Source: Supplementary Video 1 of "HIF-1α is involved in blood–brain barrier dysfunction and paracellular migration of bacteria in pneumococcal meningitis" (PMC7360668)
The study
The authors infect brain endothelial cells and mice with the bacterium Streptococcus pneumoniae, and study how the bacteria interact with the blood-brain barrier and how the host endothelium responds.

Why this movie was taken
It is the live-cell part of the work on where the bacteria are found on brain endothelium. Primary brain microvascular endothelial cells from adult wild-type mice were grown on collagen-coated, glass-bottom chamber slides and infected (10 bacteria per cell) with S. pneumoniae strain D39 carrying a GFP label (HlpA-GFP). Grey is brightfield and shows the endothelial cells, which are not fluorescently labelled; green is GFP and marks the bacteria. Single merged panel, 60x total magnification. Imaging began 1 h after infection, one image every 10 s for 2 h; this file has 35 frames, probably an excerpt, and which part of the 2 h it covers is not stated. No clock or scale bar is visible in the first and last frames.

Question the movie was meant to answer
Where are the bacteria relative to the endothelial cells and their borders, and what do they do over time?

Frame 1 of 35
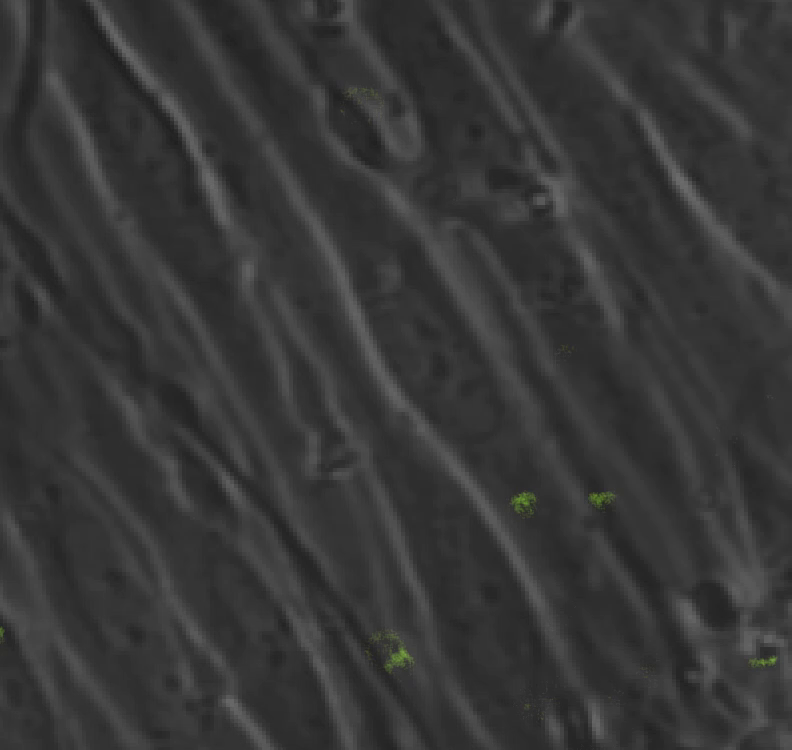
Primary mouse brain microvascular endothelial cells, the cells that line brain capillaries, form the barrier being tested here. In vivo they seal their borders with tight and adherens junctions and limit passage between and through cells; in this dish they work without the pericytes, astrocytes and blood flow that normally support them. In this field they are long, spindle-shaped and packed side by side in a common direction. The brightfield ridges probably mark their raised edges or overlaps, although without a junction or membrane marker some could be folds within a cell.

The pneumococci are non-motile cocci, so they reach a cell by settling or drifting and must then bind its surface to stay. HlpA is a nucleoid-associated protein, so HlpA-GFP reports where bacterial DNA lies, and each signal is probably a diplococcus or small cluster.

At least an hour into infection, the layer looks continuous and carries few bacteria, none of them sharply in focus: every HlpA-GFP signal is a soft patch or broken ring, as expected of bacteria lying above or below the focal plane. Two patches lie near neighbouring ridges, one sits beside a long cell margin, and another lies near rounded, refractile material that may be debris or a damaged cell. The faintest signals may be bacteria still further out of focus or autofluorescence. A single plane cannot separate surface-bound from internalised bacteria; whether the signals stay put, slide along borders or detach will help test attachment.

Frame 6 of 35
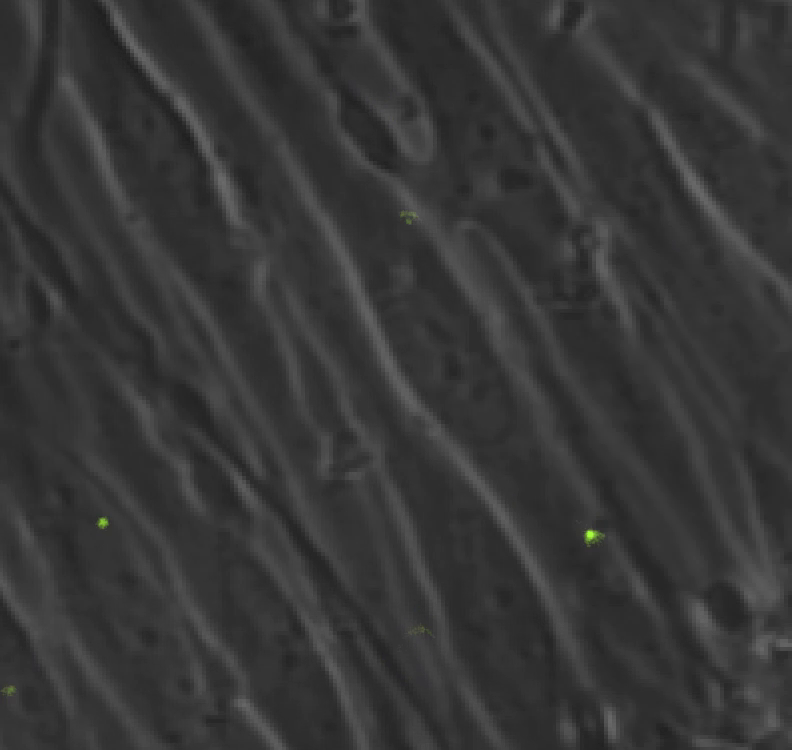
The pneumococci are still mobile over the endothelium, and none has visibly become fixed to it. Diffuse patches of HlpA-GFP sharpen into compact spots and blur again, so bacteria are moving through the focal plane, which supports reading the faint signals as out-of-focus bacteria. One of the two patches by the central ridges briefly resolves into a pair of unequal spots, either a diplococcus or two neighbours. Near the upper oval structure, what appears to be one bacterium comes into focus, makes one long step along the adjoining cell margin, then only short ones, the last of them backwards, as it blurs. Without flagella, it is probably carried by Brownian motion or fluid currents while weakly tethered or slowed by the raised edge; active crawling would not explain the reversal.

Another bacterium comes into focus over a cell on the other side of the field and stays over the same part of it, yet shifts by one to two of its own widths at each step. It could be loosely held or simply hovering; firm attachment does not fit. The signals near the debris and along the lower margin fade, which could mean detachment or a change in depth.

The endothelial cells keep their shape and alignment, with no gaps opening; only some refractile material shifts, perhaps debris or vesicles.

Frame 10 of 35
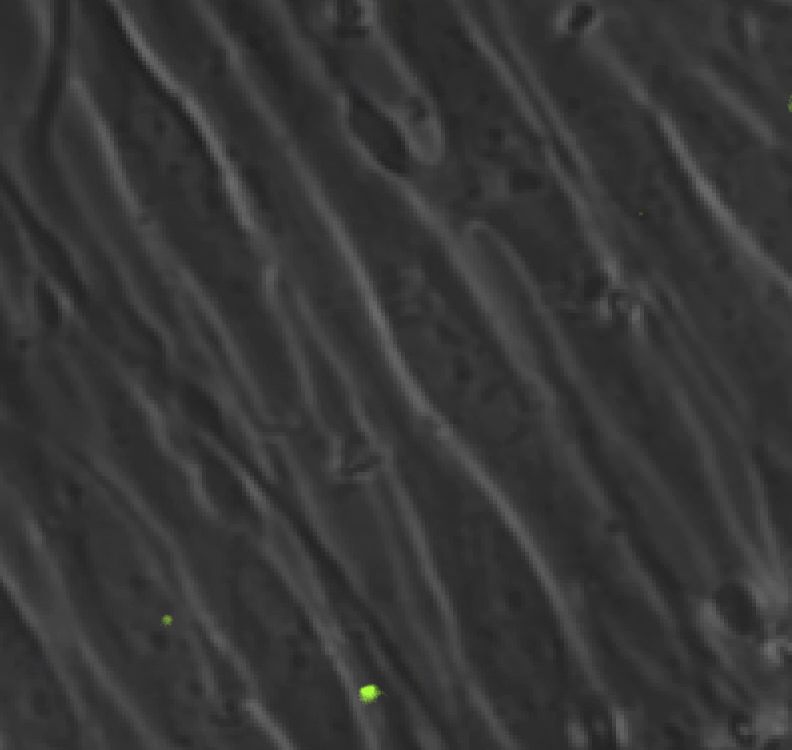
The pneumococci are still exchanging between the fluid and the endothelial surface, and one now appears to settle. A blurred ring of HlpA-GFP moves across the long axis of the lower cells, passing from a groove to the next raised margin, then holds its place there as it sharpens into a bright focus. That is what an out-of-focus bacterium, or small cluster, should look like as it enters the focal plane near the surface. Movement across the cells argues against a border simply guiding it, and whether it has bound needs longer residence.

The bacterium over the lower-left cell disappears for two frames; a similar spot then comes into focus well further along the same cell. It is probably the same bacterium, lifted out of focus while it moved along the cell, although replacement by another cannot be excluded. The one beside the long ridge stays nearby but dims, re-brightens and fades. The one below the oval structure sharpens once more, blurs and is lost. None of these foci stays both fixed and in focus. Unlabelled refractile material also shifts, which favours passive motion by fluid or Brownian jostling.

The endothelial cells show no retraction or gaps, so these encounters have not visibly disturbed the layer.

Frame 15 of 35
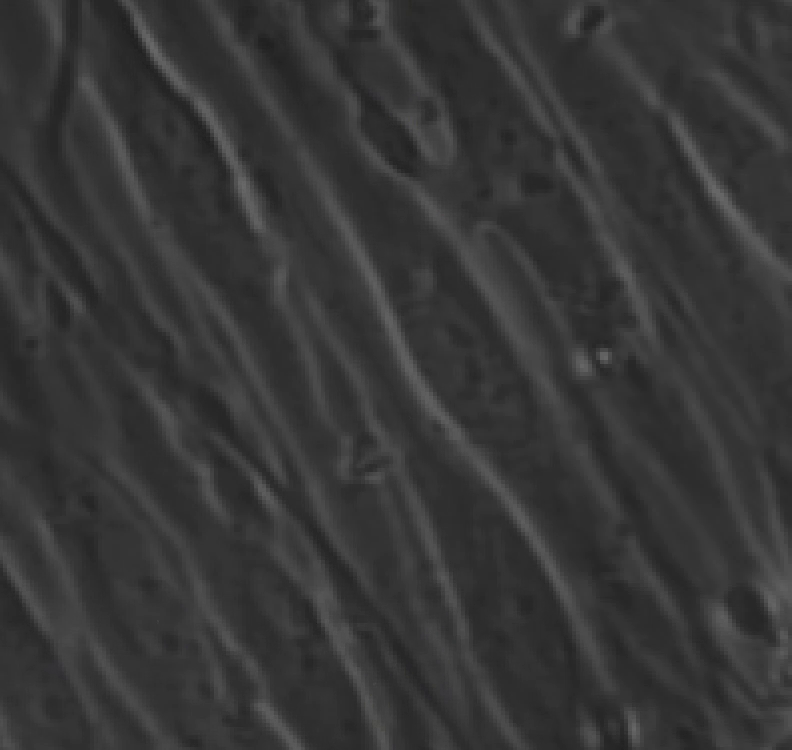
The bacteria that looked closest to settling have not stayed: by now no HlpA-GFP is in focus anywhere in the field. The bright focus beside the lower raised margin opens into a blurred arc with a second, smaller spot further along the margin. The spot brightens as the arc fades, then both almost vanish. This is probably a loose cluster or two neighbouring bacteria moving at different depths; division would be far slower. My suggestion that this focus was settling now looks wrong: its stay in focus was brief.

The lower-left bacterium only jitters over its cell, then disappears in the final step, as a weakly tethered or hovering coccus might. The cells remain similarly sharp, so a large focus shift is unlikely, but detachment, a small change in depth and uptake below the plane cannot be separated.

An unlabelled refractile particle moves from a cell margin across the neighbouring cell, then slows, again consistent with passive transport. The endothelial layer stays continuous and aligned.

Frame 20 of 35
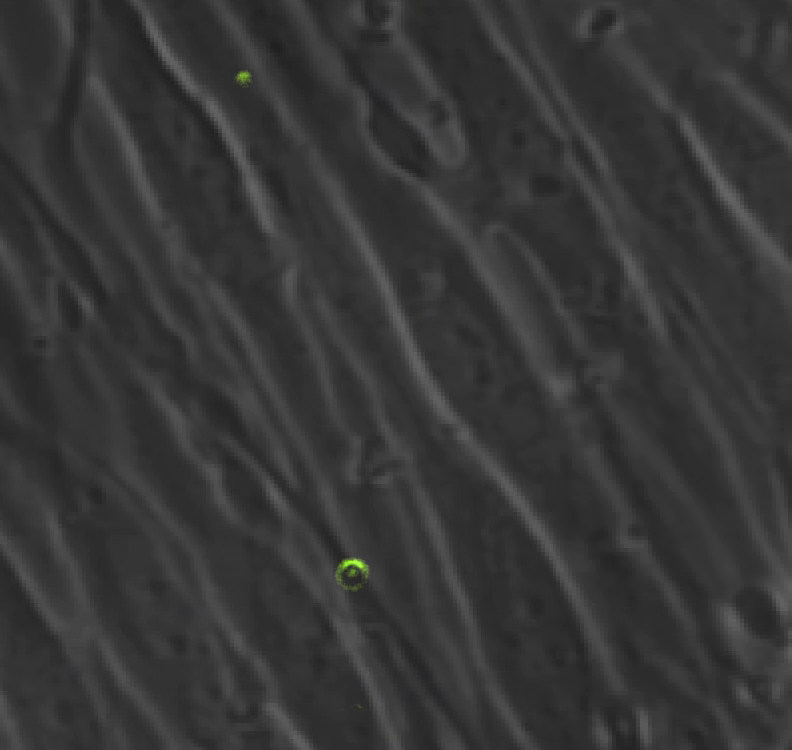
The bacteria have not been lost from the system: after a stretch with only faint, brief HlpA-GFP arcs, two strong signals return within a single frame step. One is a compact spot over a cell near a long ridge; the other, beside a lower cell margin, is a ring with a central dot. The ring is probably one out-of-focus bacterium or small cluster, not a vacuole or a ring of DNA. Neither site showed signal one frame earlier while the cells stayed similarly sharp, so rapid arrival from the overlying fluid fits better than slow emergence from inside a cell. Bleaching alone cannot explain the empty period.

A weak arc beside the long central ridge holds its place for two frames, then disappears, perhaps a brief contact or hover. Both bright signals lie near ridges, but one sighting each cannot show a preference for borders.

The refractile particle jitters without travelling far, and the endothelium remains continuous.

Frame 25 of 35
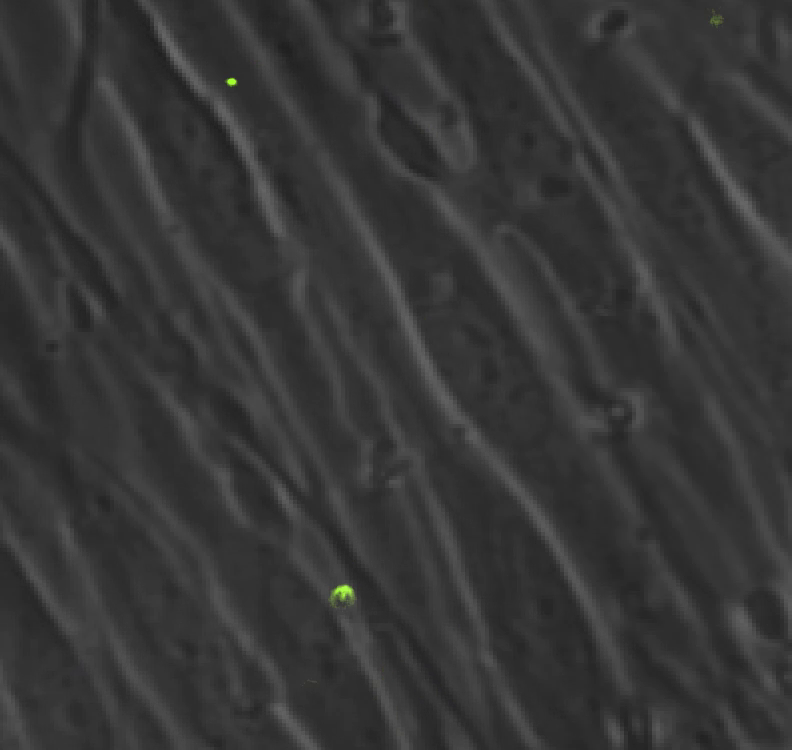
One pneumococcus is now lingering near the endothelial surface without being rigidly fixed. The coccus over the upper-left cell, once sharp, stays compact to the end of this interval, already matching the longest unbroken stay seen over the lower-left cell. It nevertheless shifts by more than its own width at each step and ends closer to the neighbouring ridge, having moved across the cell rather than along it. Its slightly elongated outline changes direction, as a tumbling diplococcus might. A flexible tether or hovering just above the membrane would both fit; firm, multi-point adhesion or tight enclosure inside the cell fits less well.

By the lower margin, the HlpA-GFP ring shrinks, all but vanishes for one frame, then returns nearby as an arc that contracts into a bright crescent. This supports reading the ring as defocus, probably from one bacterium bobbing in depth, though replacement by another cannot be excluded. As it contracts it leaves the groove and comes to lie over the raised margin itself. A separate weak arc appears further along only briefly.

The unlabelled refractile particle also wanders and changes focus, so passive motion remains sufficient. The endothelial layer stays continuous, with no visible retraction.

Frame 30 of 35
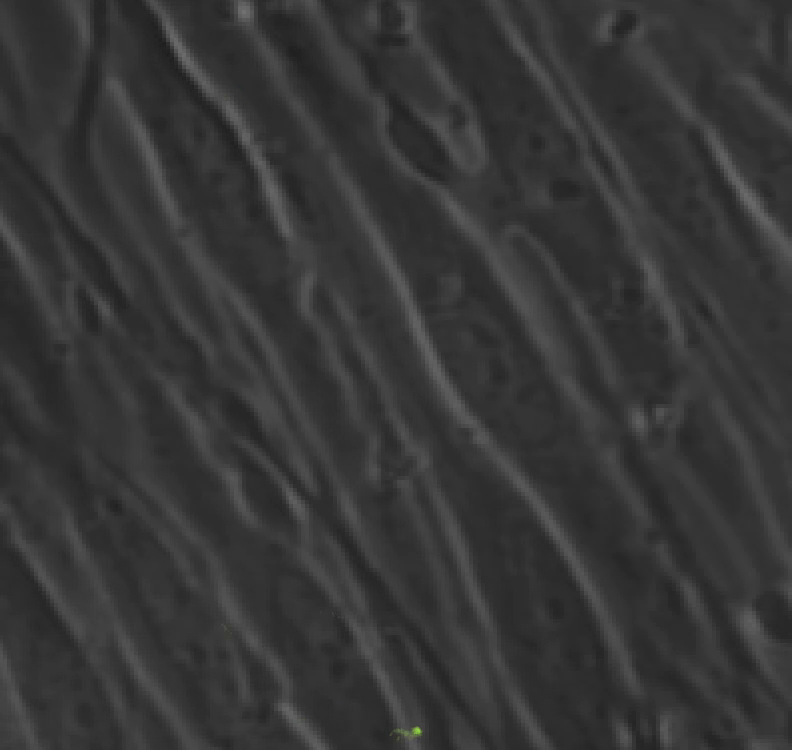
The pneumococci still leave the endothelial surface about as readily as they reach it, so even the longest-lingering visit was reversible or shifted in depth. The coccus over the upper-left cell keeps jittering back and forth, reaches the neighbouring raised margin while dimming slightly, and is gone one frame later. Reaching the margin did not visibly trap it; release or a move out of the focal plane fits better than uptake, which would probably take longer than one frame.

The bacterium by the lower margin is not caught by that ridge either. Its HlpA-GFP sharpens into a bright compact spot on the far side of the ridge, over the neighbouring cell, then opens into a ring with a central dot, a faint arc and nothing. This strengthens the bobbing-in-depth reading and shows it passing over the margin, not through it as far as one plane can tell. As it fades, a second arc is already present further along the same margin and becomes a bright spot, so these are probably two bacteria, not one gliding along the border. Another, near the upper edge of the field, sharpens over several frames and is also gone in a single step.

The unlabelled particle makes a sideways excursion and partly returns, so passive jostling remains sufficient. The endothelial cells stay aligned, with no gaps.

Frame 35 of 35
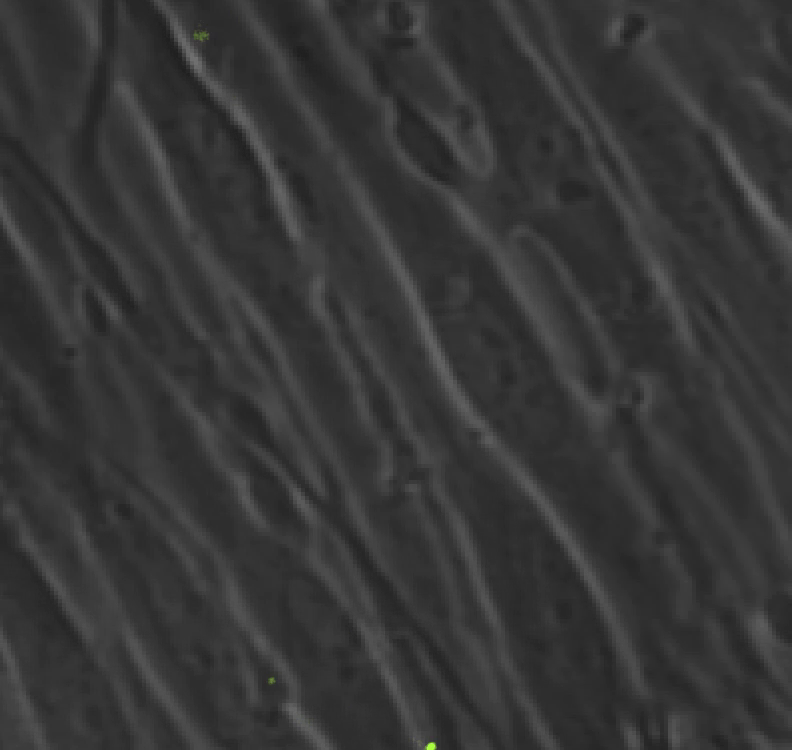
The pneumococci are still making short, reversible visits to the endothelium as the excerpt ends. A blurred HlpA-GFP signal enters over an upper cell, sharpens into a bright focus, elongates, then dims as it shifts toward the neighbouring ridge. This fits a diplococcus or small cluster tumbling into and out of focus. Beside the lower margin two signals are present at first; they fade until none is clear, and a bright one then returns at the field edge, while a weaker spot appears by another lower margin. Repeated sightings there could reflect weak tethering or successive visitors; bacteria leaving the field complicate the count.

In other work, the pneumococcal pilus protein RrgA binds endothelial PECAM-1 and pIgR, whereas non-piliated pneumococci bind only pIgR, through PspC (PMC5461002). R6, a laboratory derivative of D39, shows no pilus locus at the usual site (PMC2270847), so D39 probably has only the weaker, PspC route of these two; nothing here identifies receptor engagement. Overall, bacteria appear both over cell bodies and beside probable borders, without a demonstrable border preference or clear uptake. The unlabelled particle also jitters, consistent with passive motion. The endothelial cells remain aligned without visible gaps, though brightfield cannot exclude subtler junction or permeability changes.

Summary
Primary brain endothelial cells form a thin cellular barrier, and non-motile pneumococci must reach and bind it before they can persist or cross. If the 35 frames are consecutive at 10 s intervals, they span about 5 min 40 s, at an unstated point at least 1 h after infection.

A few soft, out-of-focus HlpA-GFP patches were present at 0 s, and some were sharp by 10 s. A spot over a lower-left cell was seen from 20 to 50 s and, further along the same cell, from 80 to 130 s. By about 90 s another had crossed to a raised margin and sharpened, but by 140 s none remained in focus. Two strong signals appeared within one step by 190 s. The coccus over an upper-left cell stayed visible through 280 s while shifting and changing orientation, reached the neighbouring margin and vanished by 290 s. The other cycled between ring and spot, probably as it bobbed in depth, and passed over a raised margin to the next cell by 250 s. Further brief visits continued to 340 s.

Passive motion, with hovering or at most weak, reversible contact, explains this best. The endothelial cells stayed aligned without visible retraction or gaps; the whole layer shifted together, which is probably stage drift.

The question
The movie answers the question partly. Bacteria appeared near the endothelial surface, both over cell bodies (frames 10, 20 and 25) and beside ridges that may be cell borders (frames 10, 20, 25 and 35). They moved, tumbled, changed depth and disappeared. The coccus visible over frames 20 to 29 gave the longest unbroken stay, but was gone by frame 30. Ridges did not visibly stop bacteria: one crossed from a groove to a margin (frames 8 to 9), another passed over a margin (frames 24 to 26), and the upper-left coccus was lost on reaching one.

I saw no stable attachment, convincing uptake or passage through a border. Border preference cannot be judged: foci are few, ridges occupy much of the field, and junctions are unlabelled. A single plane cannot separate bacteria above, on or inside cells. Longer recordings with z-stacks and a junction marker would be needed.

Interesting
1. The upper-left coccus jittered within a small area (frames 20 to 29) while edging across the cell toward a ridge, then vanished. Its typical displacement over 30 s was barely larger than over 10 s, which free diffusion would not give. This could be a flexible tether, perhaps a weak adhesin–receptor contact, or hindered hovering close to the membrane. Confidence in the restricted motion is moderate, since this is one short track; in tethering, low. Track it in 3D at higher frame rate, comparing adhesin mutants, receptor-blocked cells and inert beads.

2. HlpA-GFP signals recurred around the same lower margin (frames 10 to 35), yet the one followed best crossed it instead of staying. The cell relief may briefly trap or channel bacteria, or the membrane there may be more adhesive; coincidence is also possible. Confidence is low. Map visits against VE-cadherin or PECAM-1 labelling and surface height, with randomised positions as a control.

3. An unlabelled refractile particle travelled beside a margin and across a cell, then jittered (frames 1 to 35). It could be debris, a released vesicle or an unlabelled bacterium. Confidence in its movement is high, in its identity low. Use membrane and DNA dyes, uninfected wells, and compare its motion with that of the bacteria.

